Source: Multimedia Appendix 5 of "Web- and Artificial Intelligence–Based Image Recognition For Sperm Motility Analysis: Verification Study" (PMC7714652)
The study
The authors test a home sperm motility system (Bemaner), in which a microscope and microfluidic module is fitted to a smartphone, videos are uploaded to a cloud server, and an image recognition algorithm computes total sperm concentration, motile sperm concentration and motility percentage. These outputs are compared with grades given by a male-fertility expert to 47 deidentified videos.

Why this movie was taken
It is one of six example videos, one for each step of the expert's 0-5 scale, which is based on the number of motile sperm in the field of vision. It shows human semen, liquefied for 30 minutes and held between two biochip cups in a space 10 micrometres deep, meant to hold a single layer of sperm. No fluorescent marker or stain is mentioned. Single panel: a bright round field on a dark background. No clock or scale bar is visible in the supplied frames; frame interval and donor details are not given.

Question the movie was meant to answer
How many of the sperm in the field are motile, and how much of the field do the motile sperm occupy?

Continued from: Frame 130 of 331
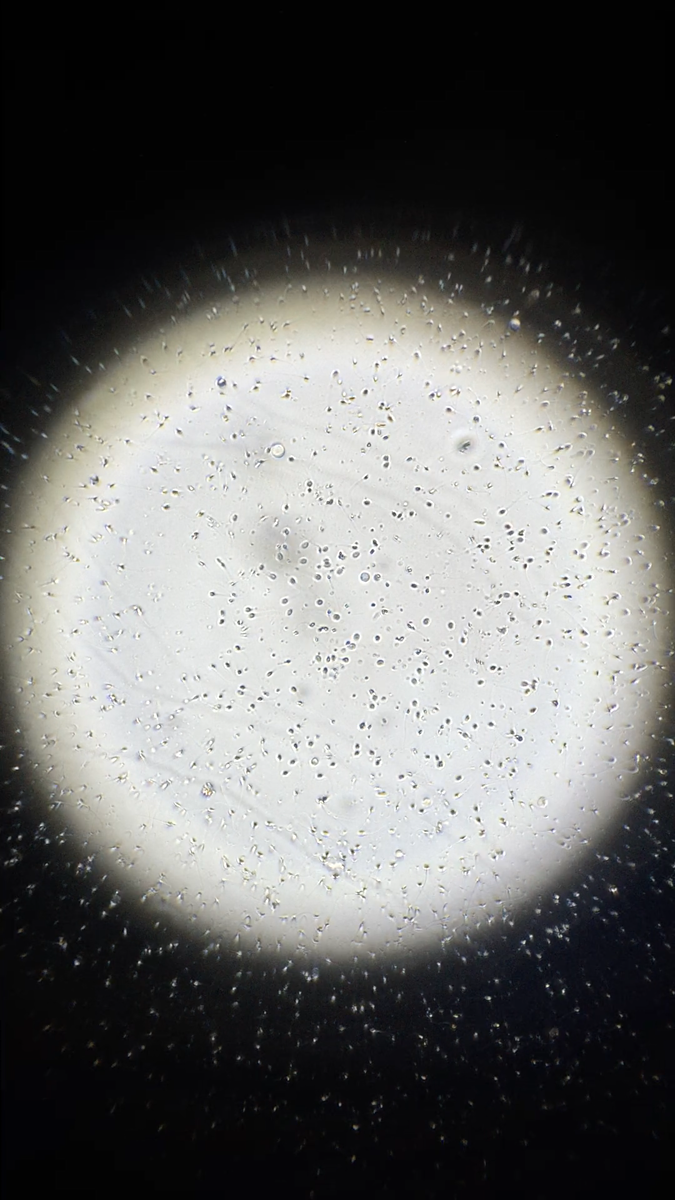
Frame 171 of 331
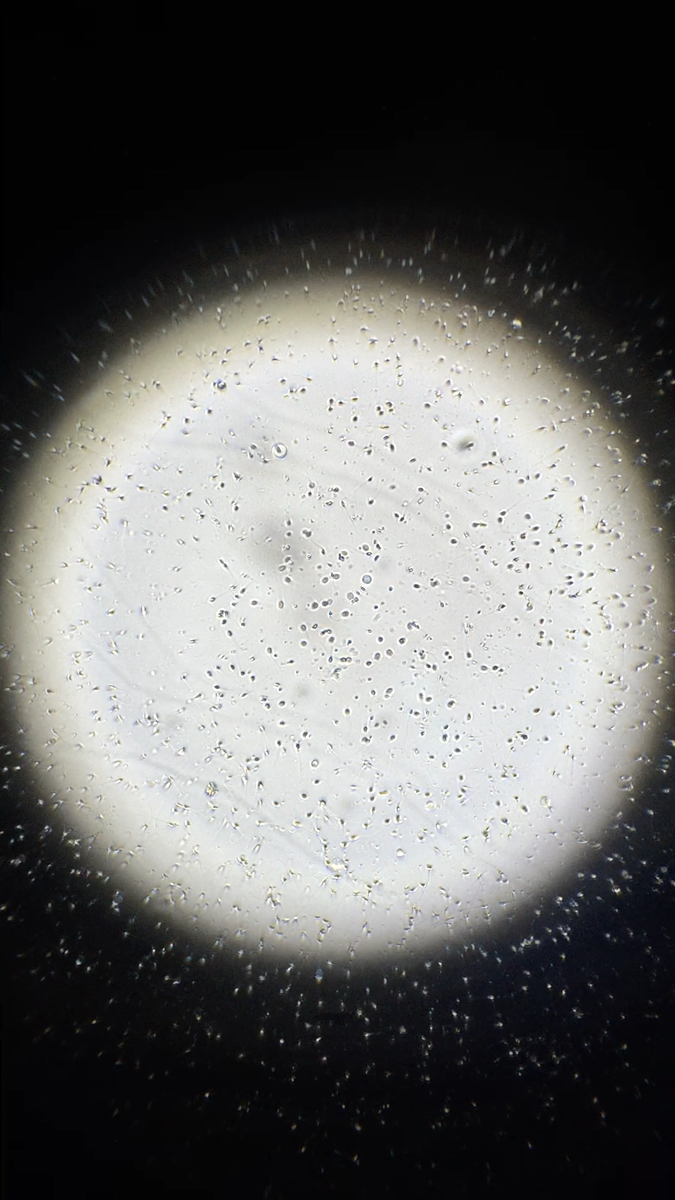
The sperm keep swimming at much the same level, with about 45% of the head-sized bodies advancing more than a head length in twenty frames. The head that lay almost against the central round cell swims on past it, so that contact was brief, more like a chance encounter than binding. If the round cell is a leukocyte, there is no sign that it is holding that sperm. The round cells again share only a small shift, so drift cannot account for the mixing.

Roughly as many heads take no part in this mixing. A slender one well to the left of the central round cell keeps nearly the same place and orientation throughout, as do several sperm with a visible tail, and the dark head toward the lower right also holds its position. Turning in place would point to a tethered but beating cell; a fixed orientation makes these more probably immotile or dead. Beyond the lower right rim, the core of the persistent group stays as it was while a loose row of other cells lies beside it. Motile cells are still present in every part of the bright field, without visible fatigue.

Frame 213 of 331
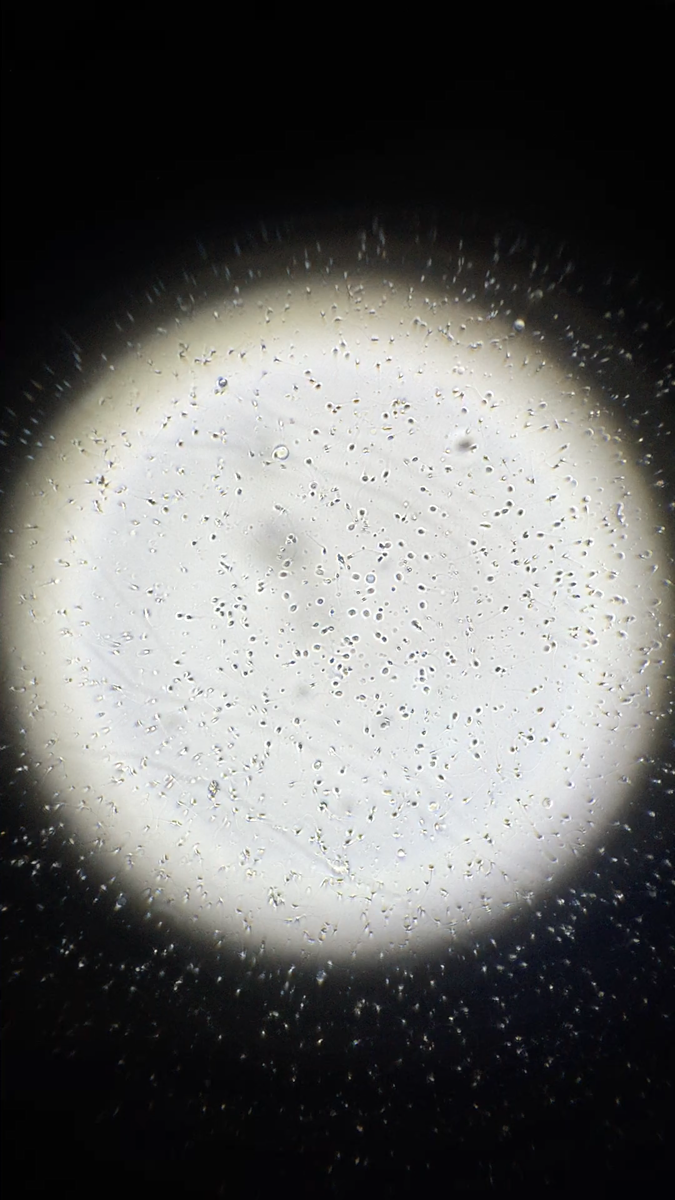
The sperm are still swimming independently through the layer of static heads. The crowd beside the central round cell has thinned, and a short row of heads now lies below that cell. Farther below, several heads draw together late in the interval into a tight knot. This is probably another chance meeting, although binding cannot be excluded until it disperses. Close to it, a group of sperm with visible tails lies in the same place and orientation through the interval, so it is probably immotile or attached.

The central round cell moves by about half a head's width, slightly more than the others, which hardly shift. In other studies, swimming cells stir the surrounding fluid and jostle passive bodies, so passing sperm may have nudged it, but the shift is near the limit of measurement. It is far too small for drift to explain the mixing.

Beyond the lower right rim, the loose row has moved away while the compact core of the persistent group keeps its arrangement. The core is therefore probably a set of non-progressing cells that swimmers pass. Motile sperm still occupy most of the bright field.

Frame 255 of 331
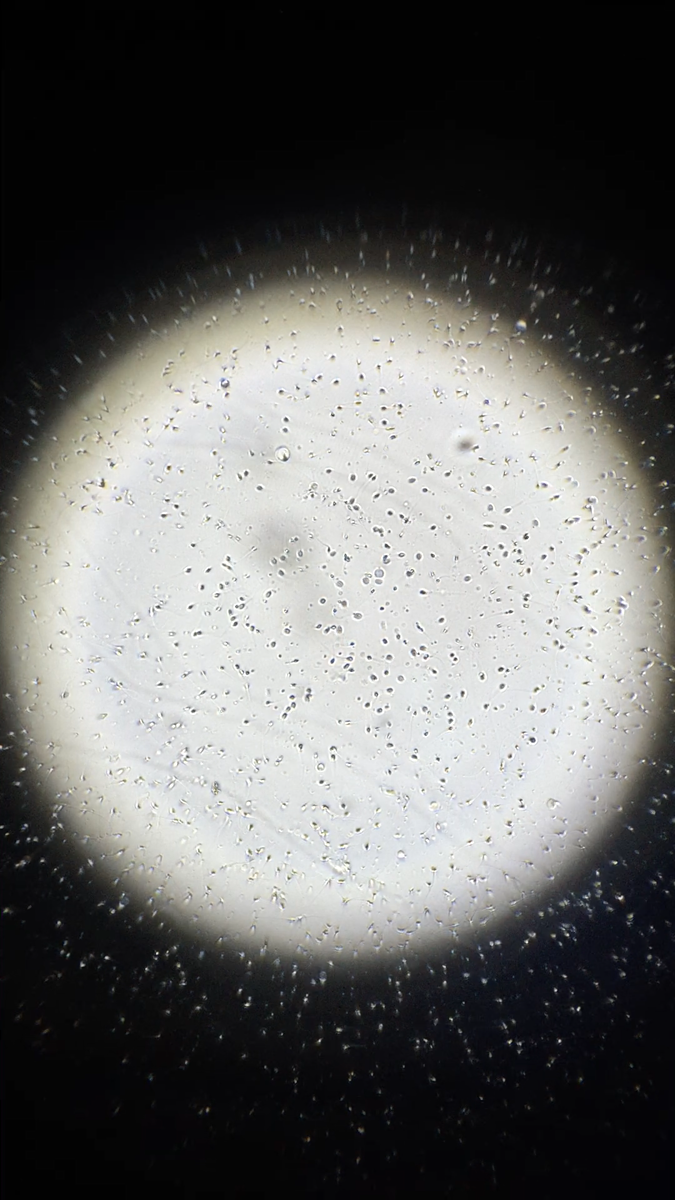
The sperm go on swimming independently, and the knot that formed below the central round cell has come apart into separate heads. That answers the open question: most of its members met by chance and were not firmly bound, though they cannot all be followed one by one. The neighbouring group of tailed sperm, by contrast, has not moved. The short row under the round cell also disperses, while a new loose group gathers farther below and to the left.

The central round cell shifts by a little more than a head's length, nearly all of it in the first dozen or so frames, while swimming heads lie close beside it. The other round cells and the static sperm creep by only about a quarter of a head length over the whole interval. This abrupt, local displacement strengthens the idea that passing sperm push it, directly or through the fluid they stir.

Toward the lower right, one dark head stays put while its neighbours rearrange, so it is probably immotile or tethered. Beyond the rim, swimmers join and leave the persistent group, whose core stays fixed. Motile sperm still occupy most of the bright field, with no visible slowing.

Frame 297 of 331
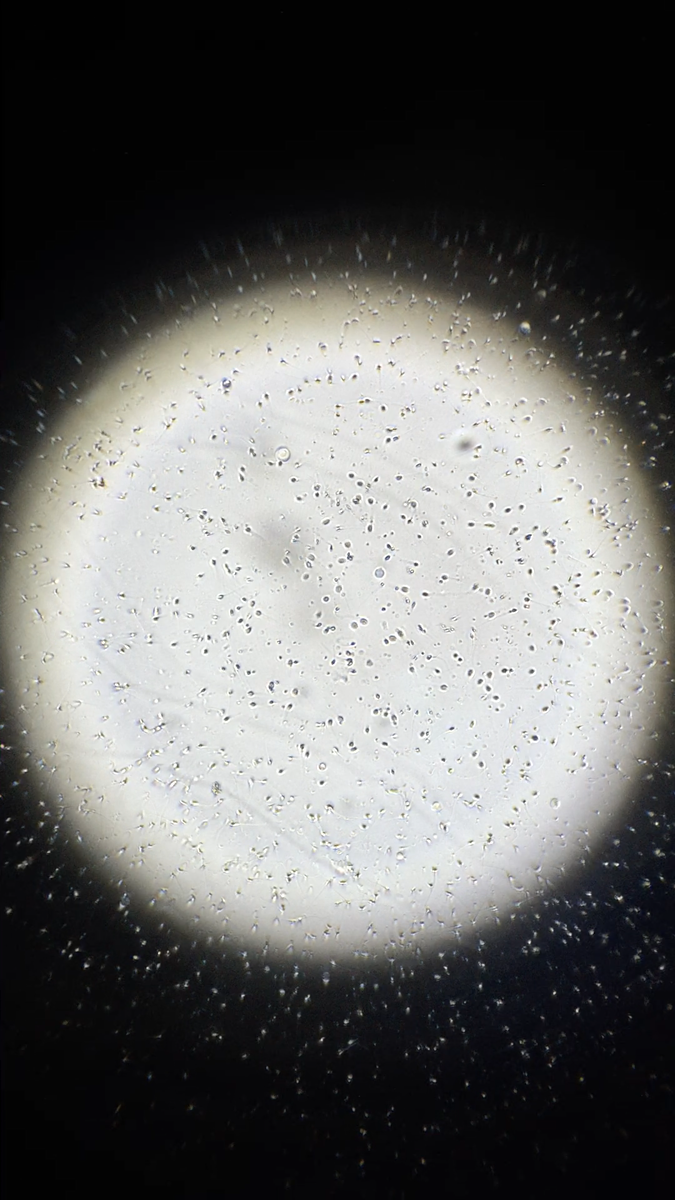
The sperm keep swimming independently, and their comings and goings now lay bare the static core of the group beyond the lower right rim. The passing cells that had made it look crowded have moved off, leaving several points of scattered light in the same mutual arrangement, shifting together only as slowly as the nearby round cells. That supports counting this core among the cells that make no progress, dead or tethered, although scattered light hides their tails. Other sperm continue to travel through the dark surround around it.

The loose group below and to the left of the central round cell also largely disperses, and different heads surround that cell. The cell itself barely moves this time. Its earlier displacement therefore was not a steady drift, which fits occasional pushes from passing sperm without proving them.

The dark head toward the lower right keeps its place, and the tailed sperm below the central cell do the same, so they remain good candidates for immotile or tethered cells. Motile sperm still occupy most of the bright field.

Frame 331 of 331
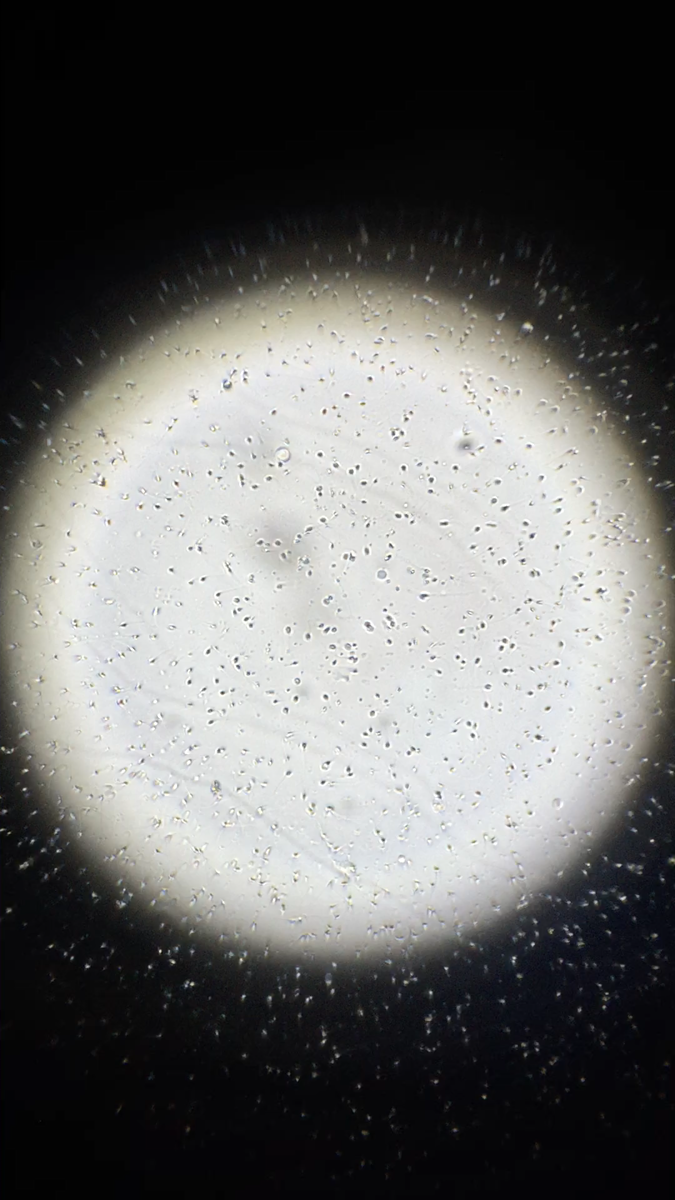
The sperm keep swimming to the end of the movie, so this sample has many motile cells spread over the whole bright field, mixed with about as many that make no progress. A close cluster below the central round cell loosens early in the interval as its swimmers leave, and the heads around that cell are rearranged again. The round cells themselves shift only slightly, so the fluid is not carrying the sperm. Beyond the lower right rim, the core of the persistent group is still in place.

The dark head toward the lower right stays put apart from a small shift like that of the round cells, as expected of a dead or tethered cell. The swimmers still cover a little over two head lengths in twenty frames and make up about 44% of the head-sized bodies followed, the same as at the start, which suggests that ATP supply and dynein activity hold up over the recording. In the body, such propulsion helps sperm cross cervical mucus, but motility alone does not show that they can capacitate or fertilise. An exact motile percentage would still require following every head, and a speed would require a known frame rate.

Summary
Human sperm swim by flagellar beating, in which dynein motors burn ATP to bend the tail. Liquefied semen leaves the cells free to move in this thin layer, yet they fall into two populations that lie side by side. At frame 1, hundreds of heads lie mostly singly. From then on, about 40–46% of the head-sized bodies that can be followed travel more than a head length in any twenty frames, along nearly straight paths, at a little over two head lengths. A similar share hardly moves. Single-frame steps (frames 58–61) are barely measurable, but they add up by frames 64–67 and break up local groups by frame 97. Loose crowds of swimmers form and disperse repeatedly; a tight knot present at frame 213 is gone by frame 255. The compact core of the group beyond the lower right rim stays in place from frame 1 to frame 331 while swimmers pass it. Pace and motile share do not decline, so propulsion is sustained throughout. The round cells and the static sperm creep slowly in broadly one direction, by about two head lengths for most and about three for the central cell, far too slowly to explain the swimming.

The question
The movie answers most of this. About 150 motile cells can be followed at any one time among some 500 dark bodies in the bright field, and some are lost in the crowd, so the motile number is probably between 150 and a little over 200. Swimmers make up roughly 30–45% of the followed bodies in every part of the bright field, so they occupy all of it, but interspersed with at least as many bodies that do not progress. Beyond the rim, about 30% of the scattering points that can be followed also travel. In the series of example files this one falls between grades 2 and 4, so it should be grade 3. The same measure finds no swimmers in the grade 0 example, only a few in grade 1 and about 300 in grade 5, which fits a middle rank. These are estimates: small debris is hard to exclude, crowded heads are lost, and speed cannot be given because the frame interval is unknown.

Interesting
Roughly half of the sperm make no progress. They include the dark head toward the lower right, the group with visible tails below the central cell and the core beyond the rim. They could be dead, or alive but stuck or lacking tail function. I am confident that they stay in place but not why. Eosin staining or hypo-osmotic swelling, with high-speed imaging of the tails, would separate these.

Swimmers lean in one direction: about two and a half times as many head against the slow drift as along it. The lean is weak but consistent across the field and over time. Human sperm can turn upstream in shear flow (PMC4031982), so a faint residual flow is one possibility, but chip marks shift the same way as the static cells, so much of the drift is probably the chip sliding. Chamber tilt or the direction of filling are others. Repeating the recording with the chip turned around and with passive beads would test this.

Crowds of swimmers come apart, including the knot of frame 213. This suggests chance meetings and little agglutination, so agglutinating antibodies are unlikely to be prominent; I am moderately confident. A mixed antiglobulin or immunobead test would check it.

The central round cell jumps a little more than a head length soon after frame 213 while others barely move. Swimming sperm probably pushed it, though no contact is resolved well enough to prove this. It is small for a leukocyte; CD45 or peroxidase staining would tell leukocytes, which could signal inflammation, from immature germ cells or debris.

